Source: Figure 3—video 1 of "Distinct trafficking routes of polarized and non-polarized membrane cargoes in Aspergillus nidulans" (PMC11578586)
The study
The authors switch on production of chosen plasma membrane proteins in growing fungal cells and film the newly made protein as it travels through the cell, to ask which secretory compartments it uses.

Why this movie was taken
It is part of a set comparing newly made cargo with markers of Golgi compartments. The cargo here is UapA, a purine transporter, tagged with GFP and expressed from a promoter that is off in glucose and switched on by moving the cells to fructose; filming is after 3 h of induction. The marker is mCherry-SedV, which labels the ERGIC/early Golgi. Young hyphae, live, no drug treatment mentioned. Green is presumably UapA-GFP and magenta mCherry-SedV (the caption does not state the colours). Single merged panel, spinning-disc confocal, each frame a deconvolved maximum-intensity projection of a z-stack, about 6 s apart, for about 10 min (clock printed at lower right). Scale bar 5 µm.

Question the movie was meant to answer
Where are newly made UapA and the early-Golgi marker over time, and to what extent, if any, do they overlap?

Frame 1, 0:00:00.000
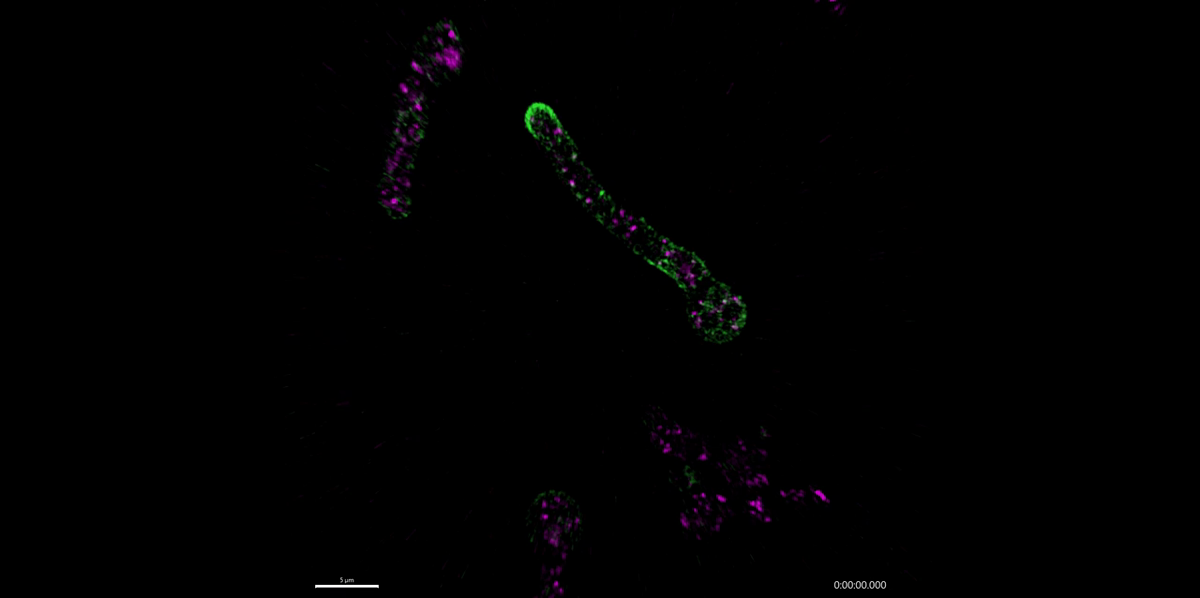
This young *Aspergillus nidulans* germling, a rounded spore body with one germ tube, is the kind of cell that adds new membrane and wall at its tip, though one frame cannot show whether it is growing. Membrane proteins such as the purine transporter UapA are made at the ER and leave it in COPII carriers. Conventional cargo then passes through the Golgi, which in this fungus is not stacked but scattered as separate cisternae. SedV, a Sed5-type syntaxin, marks the earliest of these. In other work, *A. nidulans* transporters still reach the plasma membrane when SedV is repressed [PMC7432044], so passage of UapA through SedV compartments cannot be assumed. Internal signal after recent induction should include transporter still in transit, so the movie can look for it there.

After 3 h of induction, much UapA has already reached the cell surface: it forms a dense cap around the tip and a thinner, patchy outline along the flanks and spore body. Fine UapA puncta also fill the cytoplasm, possibly carriers, ER exit sites or endosomes. SedV lies in discrete puncta along the tube and in the spore body, mostly separate from UapA, though a few spots carry both; because the z-stack is projected, some could be structures at different depths. A broader SedV patch, about 1 µm across, lies between the tube base and the spore body; it could be crowded cisternae or tag collected in a vacuole. Neighbouring cells have SedV but weaker UapA, suggesting uneven induction. One frame cannot show whether the cap reflects targeted delivery or retention.

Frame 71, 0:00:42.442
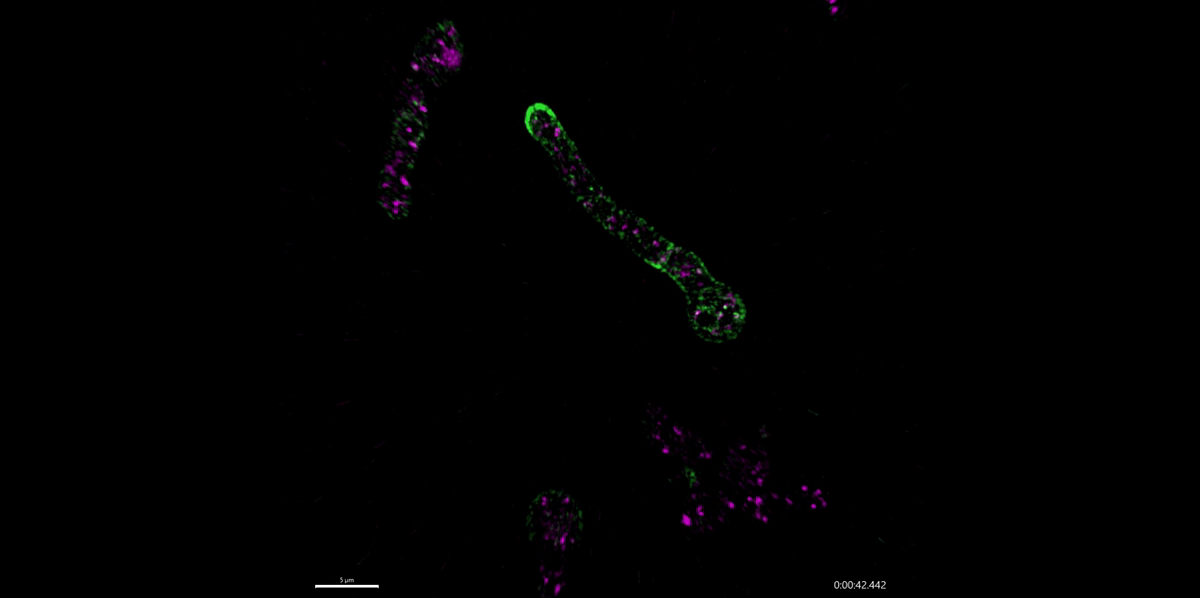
The secretory system is turning over internally while the apical pool of UapA holds steady. SedV cisternae remain separate, mobile or short-lived bodies: most puncta along the tube have changed position or brightness within 42 s, although one cluster just behind the apex stays against the same flank. Small cisternae that drift and mature could account for this, but 6 s sampling is too coarse to follow most of them individually.

At the tube base the surface pool does change. UapA was enriched against one flank at the start, and after about 30 s a second concentrated patch stands directly opposite on the other flank. A matched pair across the tube suggests a band around its circumference, perhaps marking a future cross-wall.

UapA still caps the apex and outlines the flanks, with no obvious gain there. The cap now looks broken into segments, which deconvolution could exaggerate. Most UapA puncta remain distinct from SedV. The few doubly labelled spots, mainly in the spore body, do not persist in one place, so they could be brief contacts, cargo in rapid passage or chance superposition in the projection. Sparse overlap therefore does not yet exclude fast transit. The tip has not measurably advanced.

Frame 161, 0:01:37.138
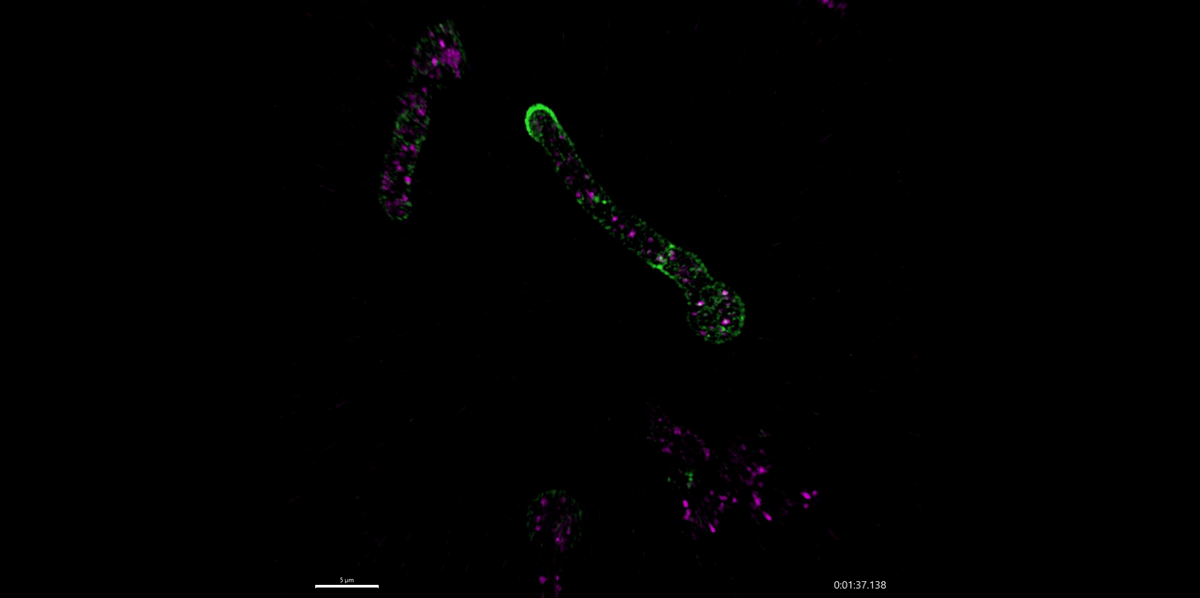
The early secretory system keeps remodelling while the UapA surface pool stays near steady state. The SedV cluster behind the apex has given way to a dimmer spot slightly farther back on the same flank, so it was not a fixed station. Drift, maturation or movement in depth could each explain this. UapA now forms a continuous cap around a tip that has not measurably advanced; the earlier segments were therefore not stable membrane domains.

In the spore body, most UapA puncta remain separate from SedV, but bright SedV spots carrying some UapA signal fade and reappear over tens of seconds. That fits intermittent contact or cargo passage, though chance superposition remains possible in the projection. One site behaves differently: near the tube base, UapA stays enriched at both flanks, with mixed UapA and SedV signal between them. This may be a septation site, where secretion is also directed in other hyphae, but no cross-wall is clearly resolved.

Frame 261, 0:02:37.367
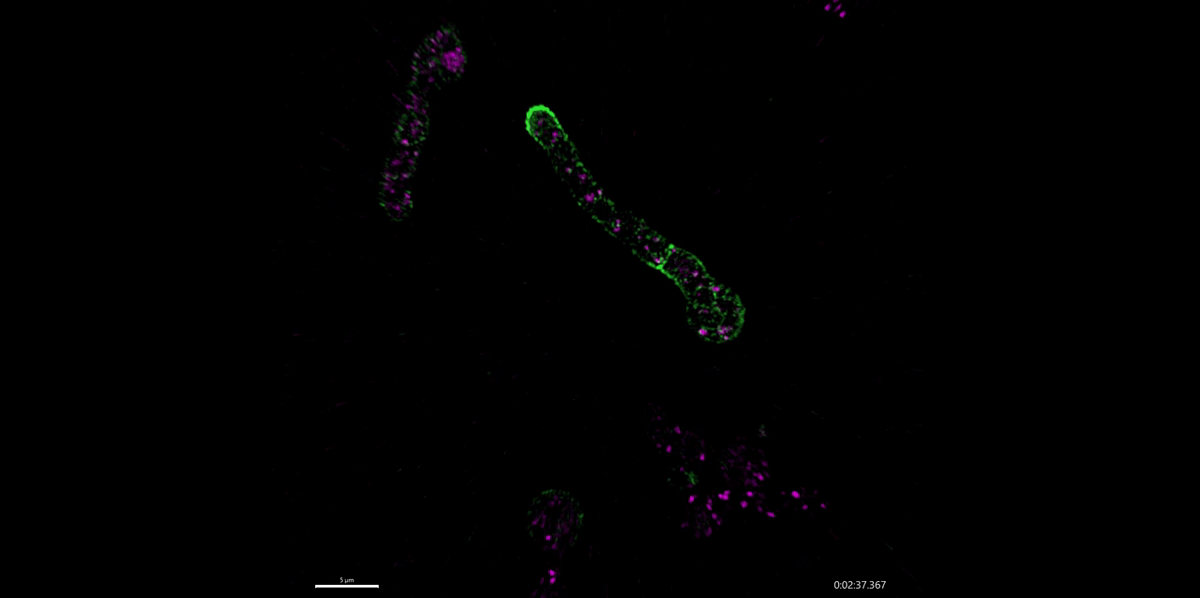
Part of the UapA inside the spore body now lies along curved lines that enclose dark, rounded areas, rather than in scattered puncta. The curves appear midway through the interval and persist. They are probably ER around nuclei, where new transporter is still being made, though membranes around vacuoles could look similar. The internal pool may therefore include ER cargo as well as carriers, and a slight focus change could have revealed it.

SedV bodies here last longer than I suggested earlier: two or three stay near the same sites for tens of seconds to about a minute, while their UapA signal varies. This favours local residence with variable cargo overlap, but does not prove UapA passes through them.

At the tube base, the two facing UapA bands sharpen and begin to extend inward, narrowing the gap between them from about 1.6 to 1.4 µm while the tube keeps its full width there. That is what an ingrowing septum would do, strengthening that interpretation; mixed UapA and SedV signal still occupies the gap. SedV puncta reappear behind the apex, clearly apart from the UapA cap, so early Golgi elements can come near the tip without joining that surface pool. The tip still has not advanced.

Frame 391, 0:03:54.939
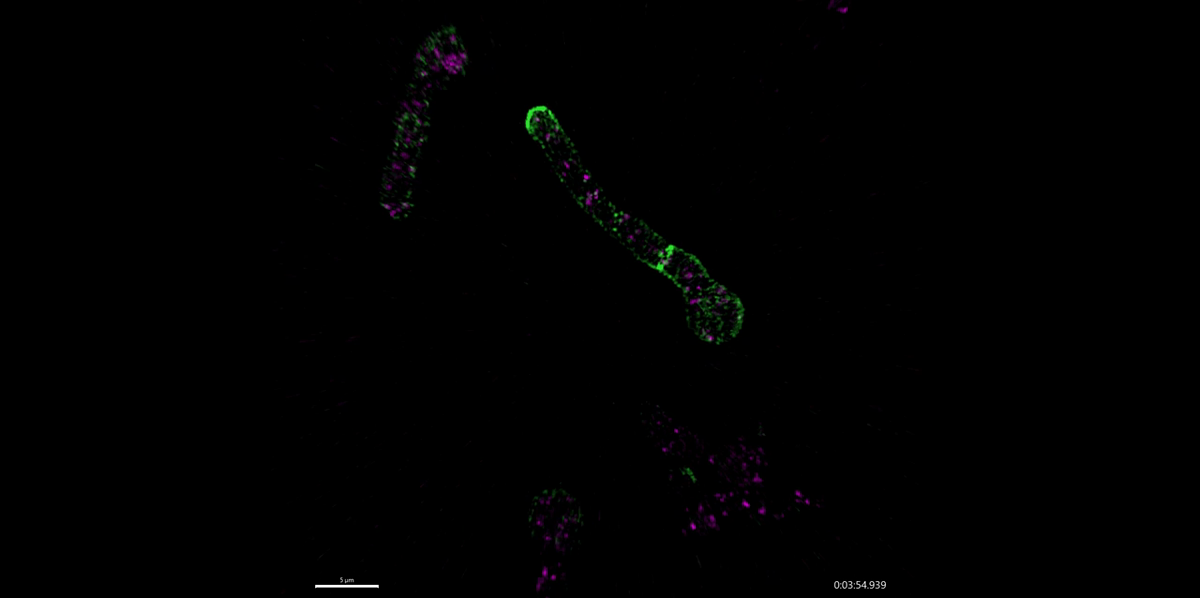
The cell is probably building a septum at the tube base: the UapA bands on the two flanks lengthen toward each other, and the gap between them shrinks from about 1.4 to 0.9 µm in 78 s. The tube keeps the same width there, so a focus shift explains this poorly; new plasma membrane growing inward would carry UapA with it.

Early Golgi elements in the spore body show persistence and slow transport rather than only flicker. One SedV body appears to move steadily along a flank toward the germ-tube neck, about 2.5 µm in 78 s. That is much slower than typical sustained motor runs, so drift with the cytoplasm or short, interrupted pulls are more likely. Another, at the rear, carries clear UapA signal for about a minute, elongates, then dims. This makes a purely momentary coincidence less likely there, but it could be cargo passage or two adjoining compartments. Most UapA puncta still lack SedV.

The curved UapA lines have given way to fine, scattered signal, so my nuclear-ER reading is weaker; a changed focal depth could also explain this. The apical cap is currently stronger on one side, and the tip has still not measurably advanced.

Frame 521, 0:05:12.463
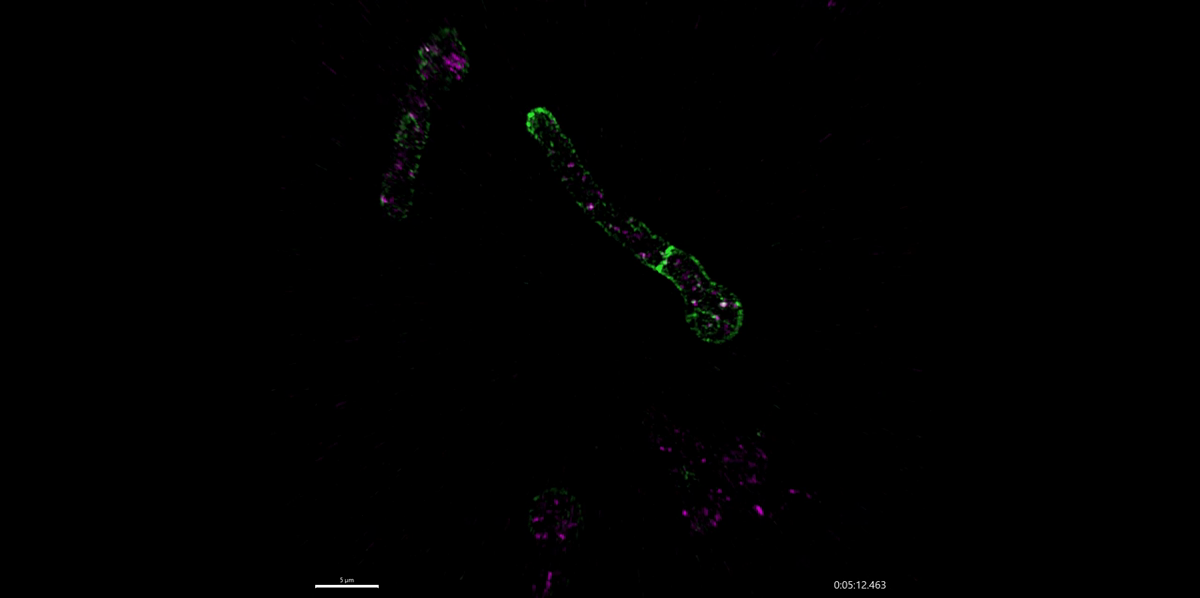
Several early Golgi elements now look like stable residents. In the distal half of the tube, two SedV sites hold nearly the same positions through this 78 s interval. UapA appears at or beside one of them only at times, then is weak again. They are a minority, since much of the SedV pattern along the tube still rearranges within about 40 s, and replacement at a fixed site cannot be excluded. In the spore body, bright spots carrying both markers appear repeatedly and become prominent, yet most UapA still lies apart from SedV. These spots may be cargo passing through, or closely adjoining membranes.

At the tube base the UapA bands keep growing inward and nearly meet, leaving a dimmer gap of roughly half a micron near the middle. Fill-in from both edges at constant tube width makes a septum under construction the best reading. Curved UapA lines around dark areas return in the spore body, reviving the nuclear-ER possibility without ruling out vacuoles.

The apical cap weakens and breaks up late, without tip advance. The septum brightens while the distal tube dims, so uniform bleaching explains this poorly; a focal shift or tilt is more likely than sudden UapA removal, though local loss remains possible.

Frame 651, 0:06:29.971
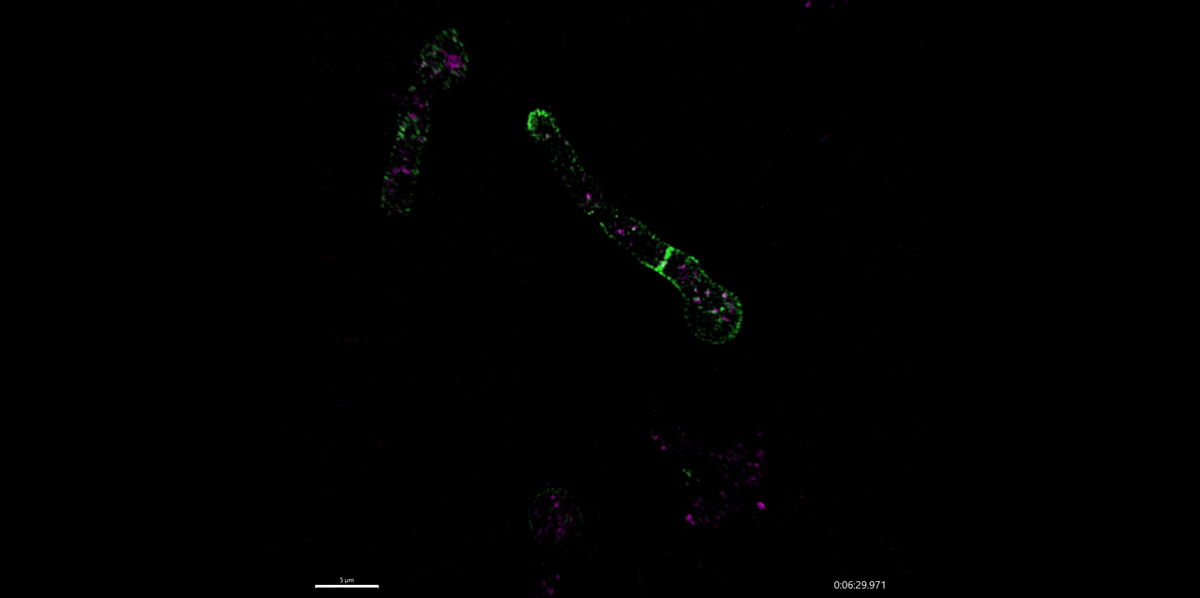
The septum approaches closure: the UapA bands from the two flanks now meet except for a small, dimmer notch near the middle, while the tube stays about 2.4 µm wide there. This matches plasma membrane growing inward as a ring, and the steady width argues against a focus change having merely revealed an existing wall.

The apical cap goes on fading, by about a fifth over the interval, and ends stronger on one flank. Its outline also narrows, from about 2.6 to 2.2 µm. A walled tip is unlikely to thin that fast, so the apex is probably slipping out of the imaged depth, and UapA loss there cannot be judged. For the same reason, the absence of visible tip advance says less from here on.

One distal SedV body persists for most of the interval, dimming briefly and shifting roughly 0.7 µm tipward, which supports long-lived early Golgi sites that drift slowly. In the spore body, spots carrying both markers recur mainly in the half nearest the neck, but their positions and UapA content vary. Another such spot now lies about 2 µm behind the apex. These remain a minority: the cap itself lacks clear SedV. Passing cargo or adjoining membranes could explain them. The curved UapA lines again break into scattered signal, leaving their ER identity unsettled.

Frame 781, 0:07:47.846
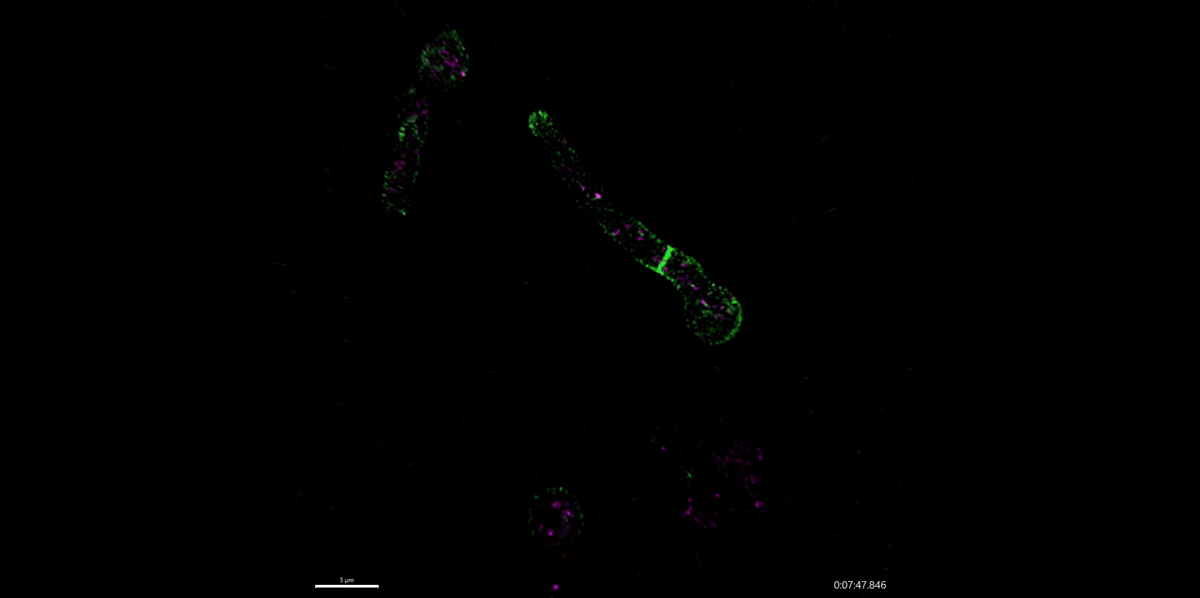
The septum now closes: the last dim notch between the two UapA bands fills by about 7:00, leaving a straight, continuous line across the tube. Ingrowth has taken about 5 min since the bands began to lengthen, close to the roughly 5.5 min from membrane ingrowth to completion in *Neurospora* [PMC4011870]. UapA must be reaching this new membrane, by delivery or by spreading from the flanks.

Individual early Golgi elements carry UapA for a while and then lose it without moving far. About 3 to 4 µm tipward of the septum, a neighbouring pair of SedV bodies can be followed for most of the interval. The one nearer the septum carries both markers from the start for roughly 45 s, then UapA lies beside it and SedV dominates. Its partner shows little UapA except for one flash lasting no more than about 12 s. Some 3 µm behind the apex, a flank site carries both for tens of seconds, both fade, and a SedV spot later stands there alone. Brief cargo passage would do this, but so would a separate UapA carrier passing alongside, and most UapA still lies apart. Doubly labelled spots in the spore body also peak early and then fade.

At the apex the bright rim becomes dimmer puncta spread over the dome, as expected if only the top of a sinking or tilting tip is still imaged. That is likelier than transporter removal, although endocytosis cannot be excluded.

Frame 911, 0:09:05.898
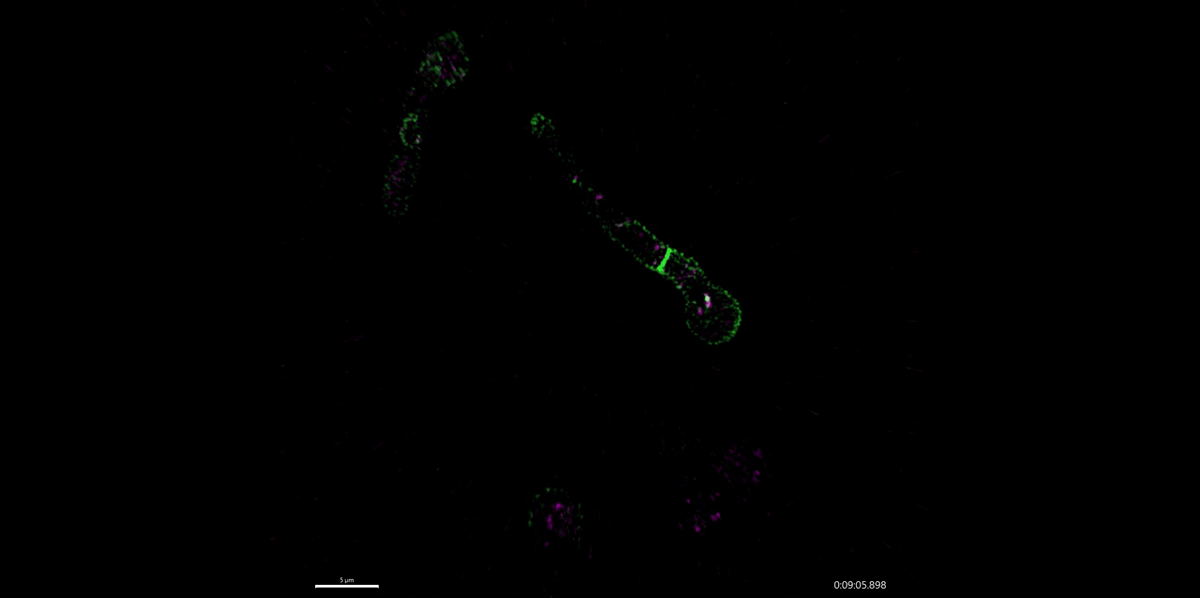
A small cluster of early Golgi bodies in the spore body, near the neck, now carries UapA repeatedly for almost a minute. A doubly labelled spot appears about 24 s into the interval; after that the brightest such spot shifts by about 1 µm and back, so it may be more than one body rather than a single site holding cargo. It ends elongated, with UapA strongest at one end and SedV at the other. That could be cargo in part of a maturing cisterna, but also an adjoining UapA compartment; most UapA still lies elsewhere. The mid-tube SedV site also persists, and its UapA signal rises and falls again.

SedV briefly enters the apical dome, for at least 12 s, without joining the UapA cap. The cap dims with the whole distal tube while the closed septum stays bright and the basal outline sharpens, so focus or tilt remains likeliest.

The neighbouring germling shows a UapA ring about 1.5 by 2.5 µm. Averaging out the flicker, a ring has held this place for several minutes. This is plausibly nuclear-envelope ER holding new transporter, though a stationary vacuole could look similar.

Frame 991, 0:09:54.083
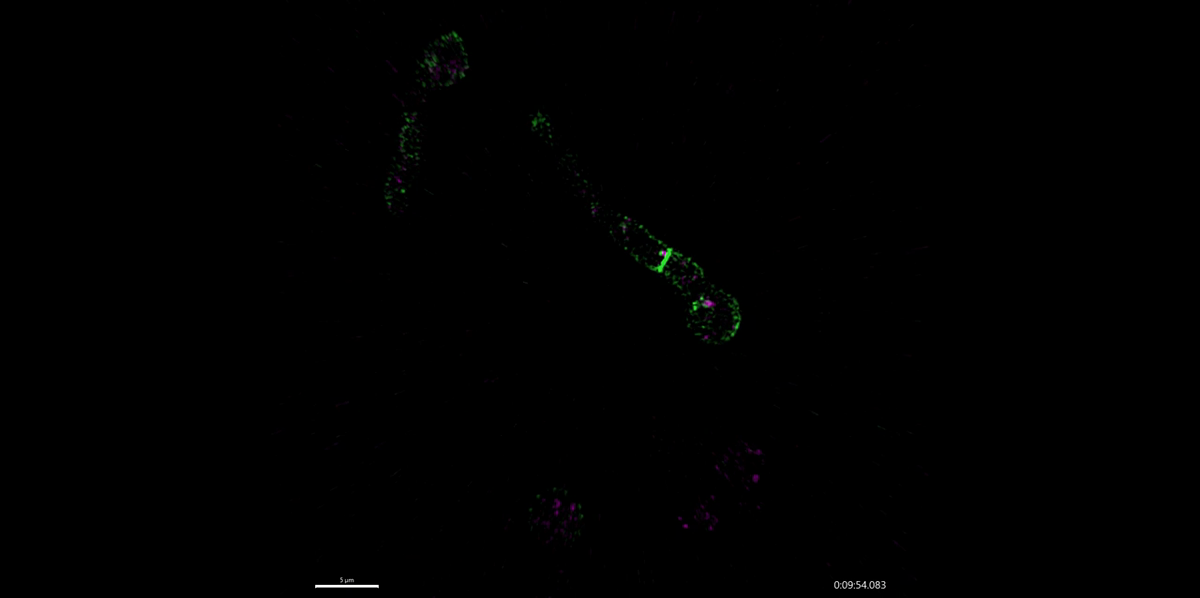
The best-followed early Golgi site in the spore body now separates from its UapA signal. Near the neck, both markers share a compact spot for about 25 s. UapA then extends to one side, and the body ends dominated by SedV, with bright UapA puncta lying next to it toward the flank. This is what cargo leaving an early cisterna would look like, but two neighbouring compartments drifting apart would look the same. The mid-tube SedV site again gains UapA, peaks, then dims.

On the tip side of the septum, a SedV body shifts roughly 0.6 µm and ends against the UapA line, probably beside or above it rather than part of it. The neighbour's UapA ring becomes faint and patchy as that cell's signal weakens. After minutes in one place this need not mean that it dispersed, so nuclear-envelope ER remains plausible.

UapA remains strong across the closed septum and is now very faint at the apex. The visible tip outline has drawn back by about 0.7 µm relative to the septum and narrowed, which fits a tip leaving the imaged depth; tip growth can be ruled out only for the earlier minutes. Overall, UapA and SedV overlap is recurrent but confined to a minority of structures. That minority is about twice what shifted-channel chance would give, so some real association with the early Golgi is likely, but passage through it remains unproven.

